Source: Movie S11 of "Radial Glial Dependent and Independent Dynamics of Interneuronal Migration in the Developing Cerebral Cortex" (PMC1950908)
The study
The authors film interneurons, which arise in the ganglionic eminence and move into the developing cerebral wall, together with radial glia in living slices of embryonic mouse cortex, and ask how the two cell types behave around each other.

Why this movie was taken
It is one of several examples from the ventricular zone, where radial glial cell bodies lie. Embryonic day 16 Dlx5/6-cre-IRES-EGFP cortex was electroporated with BLBP promoter-DsRed2 DNA, cut into 200 µm coronal slices and imaged on a confocal microscope with a 20× objective. Green (EGFP) marks interneurons from the ganglionic eminence; red (DsRed2) marks radial glia, only some of which are labelled. The yellow arrowhead marks the interneuron to follow. Single panel, 34 frames covering 9.0 h; no clock or scale bar is seen in the frames checked, and the slice orientation is not labelled.

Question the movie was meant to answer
How does the marked interneuron move and change shape over time in relation to the red radial glial cell?

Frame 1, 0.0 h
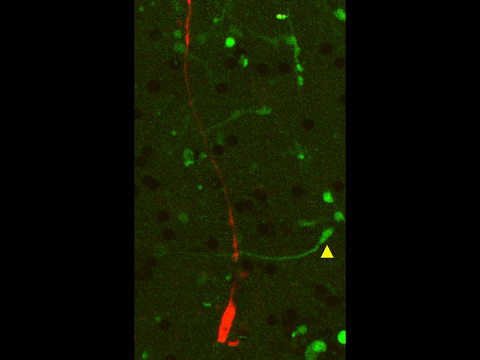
Two cell populations share this slice of embryonic cortical wall. Radial glia, the progenitors of the ventricular zone, keep their cell bodies near the ventricle and send a long process toward the pia that, in other work, also guides newborn excitatory neurons. Interneurons born in the ganglionic eminence arrive from the side. They typically explore with a leading process, then pull the nucleus forward in steps, so process and soma can move at different times. The experiment asks whether a radial glial cell is merely an obstacle to the interneuron or a surface that alters its course, speed or shape.

At the start, the DsRed2-labelled radial glial cell has a thick, elongated soma and a thin radial process, so its ventricular side is probably the soma end. The marked EGFP interneuron is already polarized: its tapered soma extends one long, curved, largely unbranched leading process that runs tangentially across the glial process, about one glial soma length pialward of the glial soma, and continues faintly beyond it. Its soma still lies about four soma lengths from the fibre, so the process has reached the glial cell well ahead of the nucleus. Crossing in the image suggests contact but cannot prove it, and unlabelled glia probably fill the gap between them. One frame cannot show whether the interneuron is advancing or paused.

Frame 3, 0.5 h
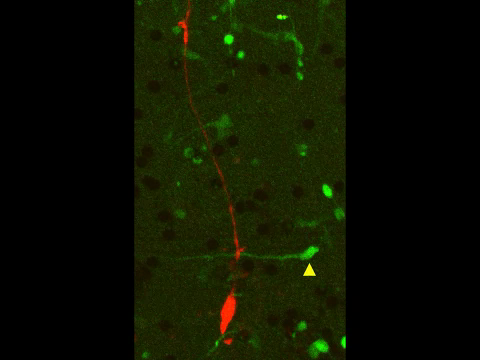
The marked interneuron is advancing toward the radial glial cell by a discrete nuclear step, so it was not paused. Early in the interval its soma barely moves while the leading process thickens just ahead of it; the soma then jumps about one soma length into that stretch, and the process straightens. In other migrating interneurons, such a swelling receives the centrosome and Golgi before microtubule pulling and actomyosin contraction behind the nucleus drive it forward; that machinery is unlabelled here. A second interneuron, farther along the radial process, shows the same swelling and then jump, so this looks like a shared migration mode rather than a response to glial contact.

The leading process still spans the glial fibre, which has not blocked it. The radial glial cell puts out a short side protrusion at the crossing, but whether contact induced it is unclear. Its soma also shifts slightly along its radial process, possibly by interkinetic nuclear migration.

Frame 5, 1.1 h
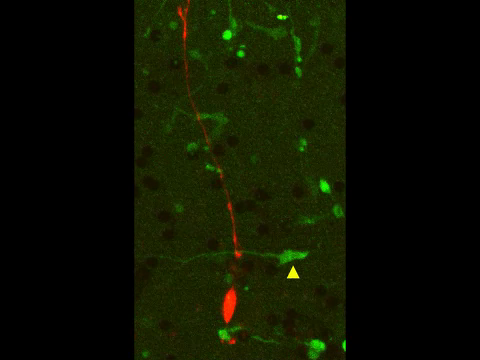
The marked interneuron repeats its two-stroke cycle and closes further on the radial glial cell. At first its soma hardly moves and rounds up, while a swelling forms ahead of it in the leading process, separated by a narrow neck. The soma then advances by about one soma length into that region, becoming broad in front and tapered behind. This shape fits a nucleus drawn through the neck as the rear contracts, though neither the nucleus nor the motors are labelled. A small spur at the front of the soma may be a new side branch. The process still crosses the glial fibre, and its course is essentially unchanged, so contact has neither stopped nor turned the cell.

The glial side protrusion shrinks to a compact knob, so it was transient. The glial soma keeps moving toward the crossing in both frames, which strengthens the case for interkinetic migration. An interneuron soma now appears beside the glial cell's ventricular end, where mainly thin processes were visible before.

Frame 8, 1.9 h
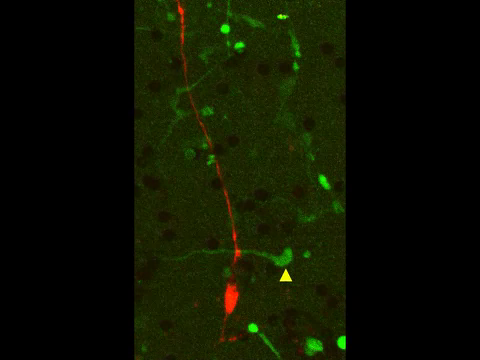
The marked interneuron is mostly in the slow, preparatory half of its cycle. It draws in its rear: the tapered tail disappears by 1.4 h as the soma rounds up, leaving a small EGFP-positive spot behind, perhaps a remnant of the trailing process, though a link could lie out of focus. The soma then creeps forward and bends into a comma, its front bulging toward the ventricle where the leading process now joins it. The bulge probably prepares the next nuclear step. The front spur seen earlier did not grow into a separate branch and may have been the start of this bend. The process still crosses the glial fibre at the same place, so the pause need not be a response to the glia.

The glial soma moves farther from the ventricle, drawing out a thin process behind it, consistent with interkinetic migration. Near its ventricular end, what appears to be the same interneuron seen there earlier moves quickly away by 1.6 h, opposite to the marked cell's heading.

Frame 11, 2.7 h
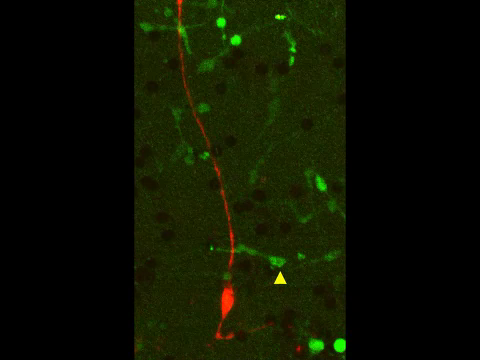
The marked interneuron is remodelling its leading process rather than moving its nucleus. The long distal stretch beyond the glial fibre is still present but thin at 2.2 h. By 2.5 h the process ends in a small bulb just past the fibre, suggesting retraction, although a faint thread may have left focus. Meanwhile the part between soma and fibre thickens, and by 2.7 h a swelling sits at the crossing. The comma-shaped soma becomes smaller, so cytoplasm has probably flowed forward, as before a nuclear step. Stopping so near the glia could reflect contact, but the process had already spanned the fibre for about two hours.

Farther up the same fibre, another interneuron passes its soma across in the opposite direction between 2.2 and 2.5 h, so this glial cell is no general barrier. The glial knob smooths away, and its soma stops rising and settles slightly toward the ventricle. At its ventricular end the glial cell shows a thin side process from 2.2 to 2.5 h, at first faint and discontinuous; it may be growing, filling with DsRed2 or entering focus. A newcomer's process nears the spot behind the marked cell, which may therefore not be a remnant.

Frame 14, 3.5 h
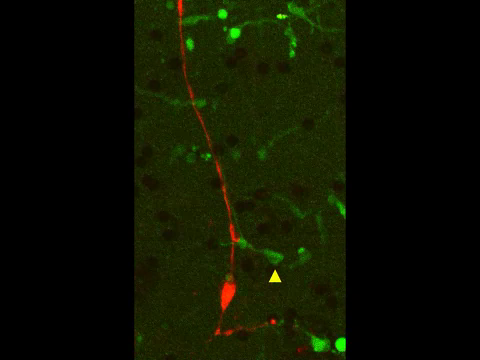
The marked interneuron is probably loading for another nuclear step while its front begins to explore along the radial glial fibre. Its swelling becomes compact against the fibre by 3.3 h, joined to the soma by a thin neck. The soma mostly holds still until it lengthens into that neck at 3.5 h, as though traction is starting to draw it forward. A short distal strand still crosses the fibre, so the leading process shortened without fully withdrawing. A new branch, barely detectable at 3.0 to 3.3 h, runs clearly from the swelling alongside the fibre toward the pia by 3.5 h, perhaps using the glial surface as a substrate.

The radial glial cell thickens just above the crossing, then extends a small hook onto the swelling by 3.5 h. This second protrusion at the meeting point strengthens the case for a local glial response, though contact and cause remain unproven. The glial soma also starts to move pialward again, by about a fifth of its length, consistent with renewed interkinetic migration. Its ventricular side process fills in and now has a bright tip, toward which a nearby interneuron extends a process. Behind the marked cell, the newcomer's soma reaches the bright spot.

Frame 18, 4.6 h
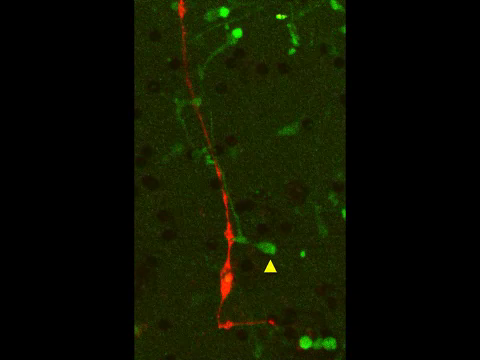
The marked interneuron is choosing a new heading: its old tangential tip fades at the radial glial fibre while its pial-directed branch takes over. The strand across the fibre is visible until 3.8 h, faint at 4.1 h and then lost, whereas the branch thickens alongside the fibre. From 4.1 h a faint strand, probably its tip, continues pialward where the fibre bends away, so the front reaches some six soma lengths from the branch point by 4.4 h and no longer follows the labelled glia throughout. In cultured interneurons, too, one of two paired leading branches is eliminated (PMC11412908); glial adhesion may favour the choice here, though that is untested. The swelling flattens into the branch point and the soma creeps only about half its length, so no full nuclear step has followed.

The radial glial soma slides about a third of its length farther pialward, its cytoplasm coming to surround a small, weakly EGFP-positive body that stays in place. Its faint ventricular extension below the bend is lost by 4.6 h, leaving the side process as its lower end. The glial hook merges into a lasting thickening at the meeting point, but varicosities also form farther along the fibre. Farther up, another interneuron at the fibre sends a branch toward the ventricle. The newcomer leaves, but the bright spot stays, so it is separate from that cell.

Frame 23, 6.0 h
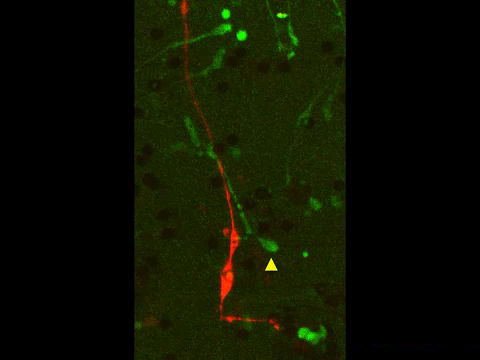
The marked interneuron is completing its turn at the front while its nucleus waits. Its soma makes no net advance relative to the stationary EGFP spot, but the pial branch thickens and becomes beaded, and the old branch point empties. By 6.0 h only a faint strand reaches the glial thickening. The base of the branch has shifted pialward and off the fibre, and the soma tapers toward it, giving a more direct route. Probably cytoplasm and cytoskeletal tension are moving into the chosen branch as adhesion at the former tip loosens; neither is labelled. The far strand beyond the fibre's bend ends in a small swelling at 5.2 h, then fades and is lost by 6.0 h, so this tip has probably retracted or left focus.

Farther up, the interneuron that had sent a branch ventricularly pulls in its bend, and by 6.0 h an elongated soma lies along that branch, off the fibre. This probably shows how such a turn ends, with the nucleus following the selected branch, here toward the ventricle.

The radial glial soma holds its place. The glial thickening persists and buds a knob on the side away from the marked cell, so its remodelling is not confined to the apparent contact.

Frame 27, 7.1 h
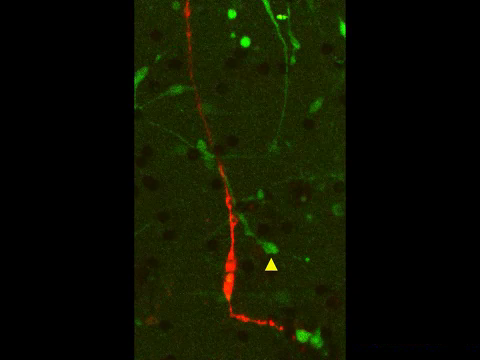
The marked interneuron still holds its nucleus back but fills the base of its new branch. By 6.3 h the thin, beaded branch has thickened near its base into a swelling joined to the soma by a narrow neck, and by 6.5 h the swelling's far end lies against the radial fibre, with a faint strand continuing pialward. Where that strand passes small EGFP-positive bodies at the fibre, a thin process now runs tangentially, back toward the side the soma came from. It spans over four soma lengths at 6.5 h and shortens by 7.1 h; it may be the marked cell's redirected tip or a process of a neighbour at the fibre. The old link to the glial thickening is lost after 6.5 h. Cytoplasm has probably gathered forward, while nuclear traction may be too weak or rear attachment too strong.

The radial glial cell clears its former contact site: the thickening bulges briefly toward the interneuron at 6.3 h, then merges into the soma. By 6.8 h a small loop forms where the swelling now meets the fibre. That the remodelling shifts with the contact favours a local response, though another varicosity forms just above.

Farther pialward, two interneurons pass their somata across the same fibre within the hour, so the marked cell's pause is not imposed by this glia on every interneuron.

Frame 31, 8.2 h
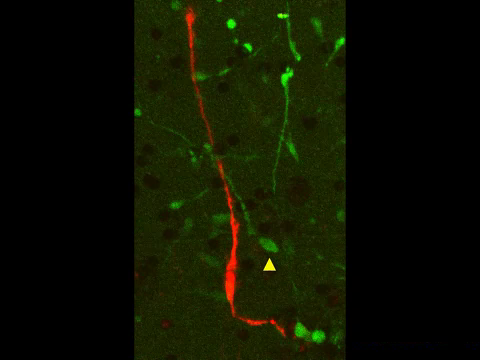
The marked interneuron spends its gathered cytoplasm on consolidating the branch rather than moving its nucleus. The swelling seen at 7.1 h thins into a beaded process that leaves the soma off the fibre and joins it farther pialward, where the faint strand is now a clearer track. The soma becomes a smooth oval with almost no net advance, so microtubule-driven extension is probably uncoupled from nuclear traction; neither is labelled. The tangential process still leaves the fibre at the far end of this track, now about three soma lengths long and brighter, and its owner remains unclear.

The radial glial cell's loop and varicosities smooth away as the swelling leaves the fibre. A second small interneuron also reached the fibre there by 7.4 h, and a soma, probably its own, lies on the far side by 7.9 h. The glial change may therefore reflect either cell.

Other interneurons stay mobile. One extends its ventricle-directed process by 7.4 h, then its soma follows steadily while the tip hardly advances. Another turns from a tangential course toward the pia without touching this labelled glia, so turning does not require it, although unlabelled glia may contribute.

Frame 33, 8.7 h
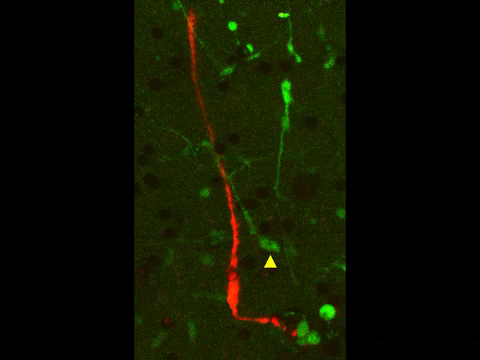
The marked interneuron still reshapes its chosen branch without moving its nucleus. The branch straightens and its base thickens again, while its far part still meets the radial fibre farther pialward. There the tangential process seen earlier gains a link to the branch: from 8.5 h a fine fork forms, and by 8.7 h it joins the branch nearer the soma than the old exit point. This could be the marked cell's own process peeling off the fibre, a fresh sprout, or a neighbour's process crossing it. The soma grows lumpy but does not advance, so forward cytoplasm alone is again not enough for a step.

Across the fibre, a neighbour shows the contrast: its soma jumps up its leading process toward the glia by 8.5 h, then pauses. The ventricle-directed interneuron lengthens its soma into its process by 8.7 h. The swelling below it is probably a second, pialward-moving interneuron.

The radial glial soma settles ventricularly. A DsRed2-poor band opens above it at 8.5 h and partly refills, perhaps a displaced nucleus or an overlying cell. Its ventricular process becomes more beaded beside the clustered interneurons.

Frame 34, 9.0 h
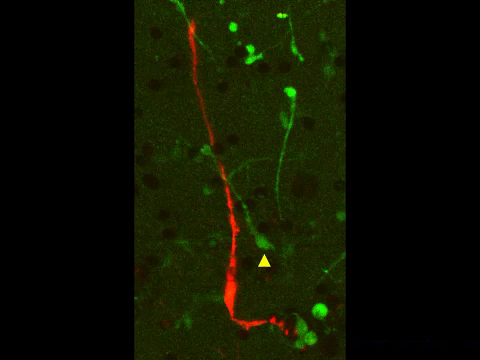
The marked interneuron finally couples a small nuclear advance to its new branch. The neck at its front closes, and the soma slides partly into the branch base, gaining roughly a quarter of its length. The broad front and tapered tail fit early traction with the rear still attached, but this is not a full step. Farther pialward, the fork resolves into a thin arc that joins the branch about one soma length ventricular of the old exit point and continues into the tangential process, while the former stretch beside the fibre is no longer seen. This favours a single leading process of the marked cell that follows the glia for a stretch and then turns tangentially away, much as its base peeled off the fibre earlier; a crossing process of the small interneuron at the fibre is not excluded.

The radial glial cell raises a small knob facing the branch, but also thickens and spurs its ventricular process, so its remodelling remains widespread.

The ventricle-directed interneuron gathers its soma and lengthens its process; the body beside it now looks clearly separate.

Over 9 h, the marked cell stepped toward the glia, then exchanged its tangential process for a pial-directed one that probably ends in a new tangential turn, without its soma reaching the fibre. Glial contact may steer its front, but cause remains unproven.

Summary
Interneurons migrate by extending a leading process, filling part of it with cytoplasm and then pulling the nucleus forward. Radial glia provide long processes that these cells meet. At 0.0 h the marked interneuron's tangential process already spans the radial glial fibre, about four soma lengths ahead of its soma. The soma makes two clear steps toward the glia by 1.1 h, then slows. From about 2.5 h the distal process thins and withdraws, and by 3.5 h a pial-directed branch leaves the swelling at the fibre. By 4.6 h this branch has replaced the old tip, and a faint strand, probably its end, runs on pialward off the fibre until it is lost by 6.0 h. From about 6.3 h a tangential process leaves the fibre there, and by 9.0 h an arc joins it to the branch. The nucleus largely waits, making only a small advance by 9.0 h. Adhesion and cytoskeletal tension probably select the branch, but neither is labelled. The glial soma moves away from the ventricle in two phases, to 1.4 h and again from about 3.3 to 4.6 h, holds, then settles back after 8.2 h, while knobs and varicosities come and go along its process. Other interneurons cross the same fibre.

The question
The movie answers the descriptive question fairly well but the causal one only partly. The marked interneuron approaches tangentially with its process across the radial glial fibre (0.0 to 1.9 h), then reorients its front toward the pia and follows part of the fibre closely (3.5 to 4.6 h). Its front probably later turns tangentially again, back toward the side it came from, though that process could belong to a neighbour. Its soma changes from tapered to comma-shaped to oval, and points into the new branch by 9.0 h, still more than one soma length from the fibre. The turn begins where the two cells appear to meet, which fits glial guidance. However, the process had spanned the fibre for over two hours beforehand, another interneuron turned without touching labelled glia, and overlap in the image does not prove contact.

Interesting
First, the marked interneuron's front and nucleus uncouple: swellings preceded steps before 1.1 h, but one at 7.1 h thinned back into the branch instead. Nuclear traction may be gated separately from extension. I am fairly sure of the behaviour, not the cause; labelling centrosome, nucleus and myosin II would test it.

Second, the radial glial cell repeatedly forms knobs and thickenings, some near the interneuron (3.5, 6.8 h), others elsewhere. This could be contact signalling or intrinsic remodelling, and a second interneuron crossed at the later site by 7.9 h. Confidence in a contact response is low; compare event rates with and without neighbouring interneurons, using glial calcium and membrane reporters and ablating the interneuron.

Third, near its ventricular end the glial cell shows a sideways process, faint from 2.2 to 2.5 h, continuous by about 3.8 h and beaded beside clustered interneurons by 9.0 h. The faint extension below the bend is lost by 4.6 h as the soma rises. It may seek contact, or reflect a displaced apical ending or slice stress. The change in shape is fairly certain, its meaning is not; apical junction staining and in vivo comparison would help.

